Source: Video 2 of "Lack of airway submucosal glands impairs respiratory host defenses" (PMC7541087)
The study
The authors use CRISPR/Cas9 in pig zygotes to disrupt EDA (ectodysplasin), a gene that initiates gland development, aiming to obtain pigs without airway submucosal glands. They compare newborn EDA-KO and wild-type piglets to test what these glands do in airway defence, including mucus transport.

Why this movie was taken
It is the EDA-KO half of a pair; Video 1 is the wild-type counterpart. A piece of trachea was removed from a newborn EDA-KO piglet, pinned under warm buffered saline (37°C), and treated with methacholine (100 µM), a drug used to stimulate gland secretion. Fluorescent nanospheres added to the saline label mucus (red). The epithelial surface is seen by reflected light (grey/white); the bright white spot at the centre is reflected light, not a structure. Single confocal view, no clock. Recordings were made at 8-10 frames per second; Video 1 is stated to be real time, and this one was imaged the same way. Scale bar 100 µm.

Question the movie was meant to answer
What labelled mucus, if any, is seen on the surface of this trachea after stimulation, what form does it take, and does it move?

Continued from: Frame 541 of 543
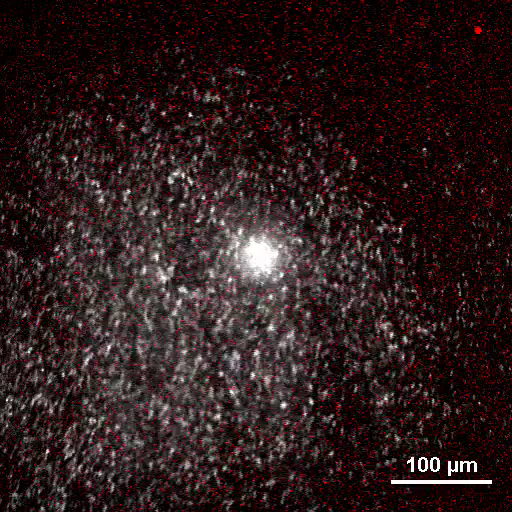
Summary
In airway epithelium, cilia sweep secreted mucus along the surface; submucosal glands normally add liquid and mucus strands. With EDA disrupted to prevent gland formation, surface goblet cells are the probable main mucus source. The 543 frames hold only 152 different images, each shown three or four times, so at 8–10 images/s the movie spans about 15–19 s. This surface stays mostly bare. Small, separate nanosphere-labelled clumps, roughly 10 µm across, cross in a shared direction, mostly at about 360–500 µm/s. One composite enters by about 7–8 s and is leaving by 8–10 s: threads, a rod about 40 µm long and a clump about 33 µm long, travelling at roughly 300–370 µm/s. Its parts bend and rotate, but none stays fixed to the tissue. Afterwards small clumps return, a quiet spell of about 2.5–3 s follows in which faint specks still move at the usual pace, and clumps resume until the end. Two small clumps seem to catch for a fraction of a second. No labelled layer builds up. Coordinated cilia probably drive this clearance, though bath flow could contribute. The speed far exceeds the roughly 17 µm/s of nanospheres on piglet trachea at an air interface (PMC5596833), so the pieces probably ride in flowing saline.

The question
Labelled mucus is sparse, mainly small separate clumps, and it moves. One exception, the composite, includes threads and a patchy strand-like link (frames 255–293; the link is clearest at 261 and 279). It shows no anchoring: between frames 259 and 291, rod and clump both travel about 340 µm and their centres end nearly as far apart as they began (about 65 and 67 µm). Frames 69–205, 361 and 541 show moving clumps; frames 1 and 429 show a nearly bare surface. In the paired wild-type recording, by contrast, strands repeatedly cross the field, with continuous labelled lengths of 300 µm or more, while this composite spans about 160 µm in all and moves at a pace similar to wild-type pieces. The difference in form is clear between these two fields, but one field each cannot establish it for the animals. Unlabelled mucus would be missed, and neither mucin source nor gland absence can be judged here.

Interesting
1. Surface mucus may assemble into strands without normal glands. The composite's joined pieces suggest this, and goblet-cell threads gather into larger assemblies in wild-type piglets (PMC8620232), but residual glands or broken tissue edges could supply them. Confidence is moderate that the rear pieces are linked, low on their source. MUC5AC/MUC5B staining of collected strands, with serial sections to check for glands, would test it.

2. The composite is mechanically uneven. After a small early separation, the rod and clump keep their centres about 67–73 µm apart while the rod overtakes the leading threads. Stiff gel may hold the rear together while limp threads ride in slower liquid; loose association is possible. Confidence is moderate in the motion, low in the cause. Fast volumetric imaging with flow tracers would separate height from stiffness.

3. Mucus arrives intermittently under methacholine. Scattered goblet-cell release or upstream aggregation could explain this, or chance in a small field watched for under 20 s. Confidence is low. Wide-field recordings before and after methacholine, then after a goblet-cell stimulus such as ATP, would test it; tracers over tissue with stopped cilia would measure bath flow.

